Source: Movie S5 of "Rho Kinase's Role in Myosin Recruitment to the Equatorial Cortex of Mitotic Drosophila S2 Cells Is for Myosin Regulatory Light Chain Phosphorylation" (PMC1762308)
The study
The authors express GFP-tagged versions of the myosin II regulatory light chain (RLC) in cultured Drosophila S2 cells, deplete chosen proteins with dsRNA, and film the cells in mitosis to test how RLC phosphorylation and Rok, a kinase that can phosphorylate RLC, bear on myosin II localization and cell division.

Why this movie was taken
It is the phospho-mimic test in Rok-depleted cells; a companion movie shows Rok-depleted cells with wild-type RLC-GFP. The cells were treated for 5 days with dsRNA against Rok. Green is RLC-E20E21-GFP, in which threonine 20 and serine 21 are changed to glutamates to mimic phosphorylation; red is mRFP-alpha-tubulin (microtubules). Single panel, live epifluorescence, 100x objective, one image every 20 s, filmed from metaphase onward; played at 10 frames/s. No clock or scale bar is visible in the frames supplied.

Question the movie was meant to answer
In a Rok-depleted cell carrying phospho-mimic RLC, where is the RLC over time, and what happens to the cell's shape as it attempts to divide?

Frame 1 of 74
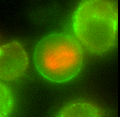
The mitotic S2 cell at the centre is about to test whether its myosin II still needs Rok if the light chain already resembles its phosphorylated form. Normally, phosphorylation of RLC at threonine 20 and serine 21 promotes myosin II filament assembly and motor activity. In anaphase, spindle microtubules and centralspindlin direct Rho activation at the equator, where Rok activates myosin and formin-built actin gives it a track; the resulting ring pulls the cortex inward. Here Rok has been targeted with dsRNA, while RLC-E20E21-GFP carries glutamates that kinases cannot switch on or off. If Rok's main job is phosphorylating RLC, the mimic should restore recruitment and furrowing; if spatially patterned phosphorylation is what places myosin, it should go astray.

The cell is now in metaphase, or close to it: mRFP-tubulin fills a compact, oblique bipolar spindle with dense microtubule bundles, and the cell is round with no furrow. Chromosomes are unlabelled, so their alignment is inferred. RLC-E20E21 already lines the whole cortex above a diffuse cytoplasmic pool, stronger along one side but without an equatorial band. That asymmetry may be partly focus in epifluorescence. Cortical association therefore precedes any visible division signal, probably because the mimic favours assembled myosin. Non-mitotic neighbours carry patchier cortical RLC.

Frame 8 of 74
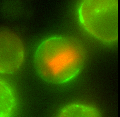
The cell has entered anaphase and is moving RLC-E20E21 from a whole-cortex coat to the equator. Little changes for the first 40 s or so; then RLC fades from the cortex facing both spindle poles while brightening on the two flanks beside the midzone, earlier and more sharply on one flank than the other. The spindle has condensed into a blunt-ended block of antiparallel midzone bundles, with faint tubulin left near one pole; the separated chromosomes probably occupy the dim gap between. From that pole a thin tubulin strand, probably an astral bundle, reaches the cortex of the fainter flank just where RLC begins to gather.

Because kinases cannot switch residues 20 and 21 on this tagged light chain, patterned phosphorylation of it is not needed to position it. Another equatorial cue must retain or recruit myosin while polar cortex releases it. In other S2 cells, astral microtubule tips that touch the cortex bring Pebble, activate Rho and gather RLC [PMC6398982], so the strand may be one such contact; the brighter flank shows none in this plane, so it cannot explain both bands. Cortical flow could also contribute. Residual Rok and endogenous RLC in the same filaments remain caveats. The cell is still nearly round, with perhaps slight flattening at the brighter flank, so recruitment precedes clear constriction.

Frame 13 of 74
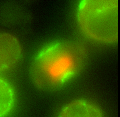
The cell has started cytokinesis: its equatorial myosin is now associated with real shape change. Over about 100 s both RLC-E20E21 bands shorten along the spindle axis and brighten while polar RLC fades to near background. The flank with denser RLC flattens first, thickens, then buckles inward against the midzone; the opposite flank lags, only straightening from an arc. The cell elongates toward its poles as its waist narrows.

The bands probably concentrate as myosin filaments slide actin and draw the cortex together, though continued recruitment or loss at the band edges would look similar. The lopsided ingression fits the RLC imbalance and the midzone lying closer to the leading flank, where equatorial signalling may be stronger. Midzone microtubules meanwhile compact into a shorter block.

So myosin carrying the mimic appears able to support furrowing despite Rok dsRNA, subject to residual Rok and the wild-type RLC comparison. Whether the furrow completes is still open.

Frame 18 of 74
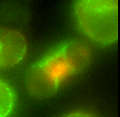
The cell is driving its furrow in mainly from one side, and RLC-E20E21 stays with the cortex that is moving. On the leading flank, the RLC band bows into a cup against the midzone over about 60 s. Its centre then fades or is hidden by overlapping tubulin, leaving RLC along the furrow walls: a distinct streak beside one daughter and a fainter one beside the other. Filament disassembly as the cortex shortens could contribute, but a fold leaving the focal plane would look the same.

The opposite flank still lags. Its band comes closer to the midzone but spreads rather than compacting, and only its ends turn inward, so this side forms a broad, flat-bottomed furrow. Meanwhile the cell elongates into two lobes and the midzone shortens, probably as the furrow gathers and compresses its microtubules. Faint tubulin near both distal poles is probably centrosomal. Mimic-bearing myosin thus accompanies deep ingression, although the two daughters remain broadly joined.

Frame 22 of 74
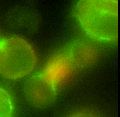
The cell is drawing its equatorial myosin together over the midzone: the two RLC-E20E21 bands, still separate at the start of this interval, merge within about 40 s into one mass lying over the central microtubules. The lagging flank makes most of this move, sweeping inward until no gap remains between it and the leading flank, and over 80 s the RLC spread across the equator narrows by about a quarter. This is what closing of a lopsided ring would look like, although in epifluorescence the ring's near and far sides are superimposed, so its opening cannot be seen.

Arms of RLC run from this mass along the inner edges of the daughters. Two bright arms border one daughter and converge on its neck; the other daughter keeps fainter ones. Myosin thus stays on furrow walls as the daughters round up on either side, probably because these walls are the sides of a broad furrow folded against each lobe.

Tubulin in the middle becomes broader and dimmer, so the midzone is probably leaving focus or loosening. Faint tubulin foci within both daughters are probably centrosomal arrays regrowing or coming into focus. Constriction continues, but a tubulin-rich connection remains, so closure is not shown.

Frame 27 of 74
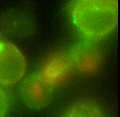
The cell packs its equatorial myosin into a compact mass beside one daughter's neck, but a tubulin-rich middle compartment still lies between the daughters. For about 40 s the merged RLC-E20E21 goes on narrowing across the equator, by another quarter, and brightens slightly, as a contracting ring would. Then its signal begins to fall, and by the end it looks like a small oval loop next to this nearer daughter. The two RLC arms along that daughter's neck shorten and fade over the same time, either pulled into the mass or lost from the furrow walls. Neighbouring cells change outline and lose cortical puncta, so a shifting focal plane probably explains part of the dimming.

The tubulin focus in the near daughter strengthens sharply and then begins to dim, while the far one grows more steadily and midzone tubulin dims and broadens. This fits microtubules regrowing from centrosomes as central bundles loosen, though focus again contributes. The foci end slightly closer together than they began, so pole separation has stopped. The mimic has therefore supported both furrowing and gathering of myosin at the centre, but there is still no narrow intercellular bridge or visible closure.

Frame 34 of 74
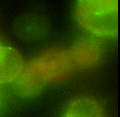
The dividing cell keeps a small remnant of its contractile myosin beside the near daughter, while the rest of the equator loses definition. Over 140 s the compact RLC-E20E21 mass dims by about a third, mostly in the first 80 s, yet a little loop or cluster of RLC patches remains at the junction between the near daughter and the middle compartment. A contracted ring seen obliquely would look like this, though separate cortical clumps would too. No bright RLC line marks either neck.

The middle becomes a long, broad oval and its boundary with the near daughter becomes shallower. If some myosin has let go, tension and pressure in the lobes could push cytoplasm back into the middle, the first step of furrow regression. Focus is at least as good an explanation: neighbouring cells lose edge sharpness too, and the surviving cluster argues against loss of the whole ring. Partial relaxation is therefore possible but not established.

Tubulin is now spread through the middle and along its edges, fitting looser central bundles or defocus, while the foci in both daughters blur. These foci keep about the same spacing, so the two poles have not collapsed together. Whether division will complete is still open.

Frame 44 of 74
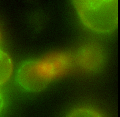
The cell is gathering myosin and microtubules again where the near daughter meets the middle, so lasting furrow regression looks less likely. The small RLC-E20E21 cluster at this junction stays in place and gains contrast steadily, while tubulin collects around it and the tubulin-filled connection narrows by about a third in the second half of the interval. The near daughter remains a distinct, rounding body, partly overlapped by the tubulin mass. Midzone crosslinkers probably rebundle the microtubules as a surviving ring remnant tightens; return to focus could add to this.

RLC also comes back to the near daughter's outer cortex. It first appears at the tip facing a neighbour, and over the last 100 s or so extends into an arc around the polar cap, the region it had left in anaphase. Equatorial Rho signalling has probably become more restricted with mitotic exit, leaving the mimic free to bind cortical actin elsewhere. The neighbour withdraws at the same time, so lost contact or less overlapping light could also make the arc clearer.

The far daughter stays a distinct lobe but loses its tubulin focus and blurs, so whether its neck is open or closed cannot be judged.

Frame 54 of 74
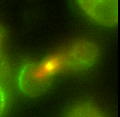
The cell is tightening its middle, drawing microtubules and RLC-E20E21 into a compact, midbody-like core. The small RLC cluster beside the near daughter condenses into one intense spot, mostly in the last 100 s, at the place it has held for several minutes. Around it the diffuse tubulin gathers into a short bundle reaching toward the near daughter, and the connection there narrows by about another third. Midzone crosslinkers probably compact the microtubules while a remnant of the contractile ring closes around them. Return to focus could sharpen the spot, but the narrower waist also suggests real constriction. Closure remains unproven.

The near daughter's polar RLC arc lengthens over the cap for about the first 80 s, then brightens and shortens a little as its tip flattens, fitting local cortical contraction. The far daughter moves inward, regains a clear rounded outline and gains a fainter RLC streak along one flank. Mimic-bearing myosin thus occupies both the middle and restricted patches of daughter cortex, rather than an even coat.

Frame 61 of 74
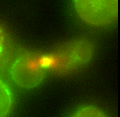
The cell is concentrating myosin at what now looks like a midbody at the near daughter's neck. Over 140 s the RLC-E20E21 spot grows on the tubulin bundle, and RLC also projects slightly beyond the bundle on one side, as expected if a contracted ring surrounds the microtubules. The notch beside it sharpens and the near daughter rounds up, which supports real constriction; the spot is too bright to give the bridge's width, and closure is still unproven.

The near daughter's tubulin condenses into a focus at the end of the bundle, set apart from the midbody, and fine microtubules fan from it into the daughter, so it is probably a centrosomal array. Its polar RLC arc fades gradually while a thin, more even cortical line appears elsewhere, so the local contraction is probably relaxing as the cell rounds. On the other side, tubulin fans into a broad, blurred compartment continuous with the far daughter, whose RLC streak shrinks to a small patch. The old middle thus seems to be going to the far daughter.

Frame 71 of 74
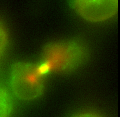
The cell now has two rounded daughters joined by a compact midbody, so the mimic-bearing myosin has carried division to a late, narrow-bridge stage despite Rok dsRNA. Over 200 s the bundle of microtubules in the bridge thins by roughly 30% while the RLC-E20E21 spot keeps nearly the same size, so by the end RLC flanks the tubulin on both sides. This strengthens the reading of a contracted ring around microtubules that are being packed together or lost from the bridge, though some fading of the tubulin label could add to the thinning. Faint tubulin links the midbody to the sharpening focus in the near daughter, probably a centrosomal array at the end of residual midzone bundles.

The far lobe and old middle draw together into one shorter, rounder daughter, with tubulin massed beside the midbody and the RLC patch dispersing. The near daughter's polar arc also fades to small remnants, so strong RLC is now almost confined to the bridge, probably held by ring scaffolds as cortical tension relaxes. The bridge swings as the daughters shift but stays intact: late cytokinesis is visible, abscission is not. Residual Rok remains a caveat.

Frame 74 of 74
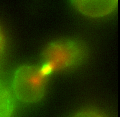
The cell holds its late-cytokinesis state through the last 60 s: RLC-E20E21 stays concentrated in a compact spot around the bridge microtubules, flanking the tubulin on both sides. Such stability fits a constricted ring maturing into a midbody ring. In other S2 cells anillin, working with Citron kinase (Sticky), retains the cortex during this transition, while septins favour removal of anillin-bearing membrane [PMC7575755]; these proteins are not labelled here. The daughters shift slightly together and the bridge moves with them, still intact, so abscission is not shown; in other cells it can take far longer than this.

The near daughter's cortex carries only a thin, patchy RLC line, mainly facing its neighbour, and its tubulin focus loosens a little, within what focus could explain.

Overall, the mimic left the polar cortex, gathered at the equator and accompanied furrowing to a narrow bridge, despite Rok dsRNA. Myosin can thus be positioned without changing phosphorylation of the tagged light chain. In the companion Rok-dsRNA cell with wild-type RLC, RLC stays diffuse and no furrow forms, which supports rescue by replacing Rok's phosphorylation of RLC. That cell is a single, larger example with an irregular spindle, and depletion is not measured in either.

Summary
Cytokinesis uses signals from anaphase microtubules to activate Rho at the equator, where actin and myosin II pull the cortex inward. Rok normally helps by phosphorylating RLC; here the tagged RLC carries a fixed mimic. At metaphase (0 min), RLC-E20E21 lined the whole cortex of a round cell. By about 2:20, in anaphase, it had faded from the poles and gathered at both equatorial flanks. Furrowing was clear by 4:00 and deep but lopsided by 5:40. By 7:00 the two RLC bands had merged into one mass over the midzone, which was narrowest at about 7:40.

From about 8:40 to 14:20 the cell held two lobes around a broad, tubulin-rich middle, and RLC there dimmed to a small cluster beside the near daughter. Partial relaxation is possible, but a shifting focal plane probably contributed, and the cluster never vanished. It regained contrast from about 11:20 and by 17:40 had condensed, in place, into an intense spot on compact midzone microtubules. By 23:20 two rounded daughters were joined by a midbody-like bridge whose tubulin had thinned inside the RLC; it persisted to 24:20, the end. Abscission was not seen.

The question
The movie answers the descriptive question largely clearly. RLC-E20E21 moves from the whole cortex (frame 1) to the equator (frame 8), follows the furrow (frames 13–18), merges over the midzone (frames 20–24), persists as a small cluster (frames 27–50) and ends concentrated at the intercellular bridge (frames 54–74). The cell elongates, furrows unevenly and becomes two rounded daughters joined by a narrow bridge. The neck's shape in frames 27–40 is ambiguous because of focus, and final separation is not shown.

The causal question is answered partly. Equatorial localization without changing phosphorylation of the tagged light chain is well supported. Rescue of Rok loss is supported by the companion movie: a Rok-dsRNA cell with wild-type RLC keeps it diffuse and never furrows. In another companion, the mimic in cells depleted of endogenous RLC instead of Rok also reaches the equator. These are single cells, the wild-type one is larger with an irregular spindle, and Rok depletion and endogenous RLC are unmeasured here.

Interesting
First, one flank furrows ahead of the other (frames 13–18). Denser RLC or a closer midzone could drive this. A tubulin strand also reaches the slower flank where its RLC band forms (frames 6–10), and such contacts can activate Rho in S2 cells [PMC6398982]. The asymmetry is clear, its cause uncertain. Confocal stacks with a Rho activity sensor, or displacing the spindle, would test it.

Second, RLC returns to the near daughter's polar cap as an arc, which grows, brightens, shortens as the tip flattens and then fades (frames 38–61). Daughters in the companion movie of the mimic without Rok dsRNA also carry late cortical arcs, so Rok loss is not needed for them. Because the mimic is fixed, actin or Rho changes may govern this, perhaps relieving polar pressure or responding to the adjacent cell; the function is a guess. Actin imaging, laser ablation of the arc and filming isolated cells would help.

Third, the swollen middle seems to join the far daughter while the bridge forms at the near neck, where the RLC cluster had stayed (frames 27–71). Closure may therefore choose one edge of a broad furrow. I have low to moderate confidence, given focus. Three-dimensional membrane and anillin imaging, with wild-type RLC and undepleted controls, would show whether this is real or mimic-specific.

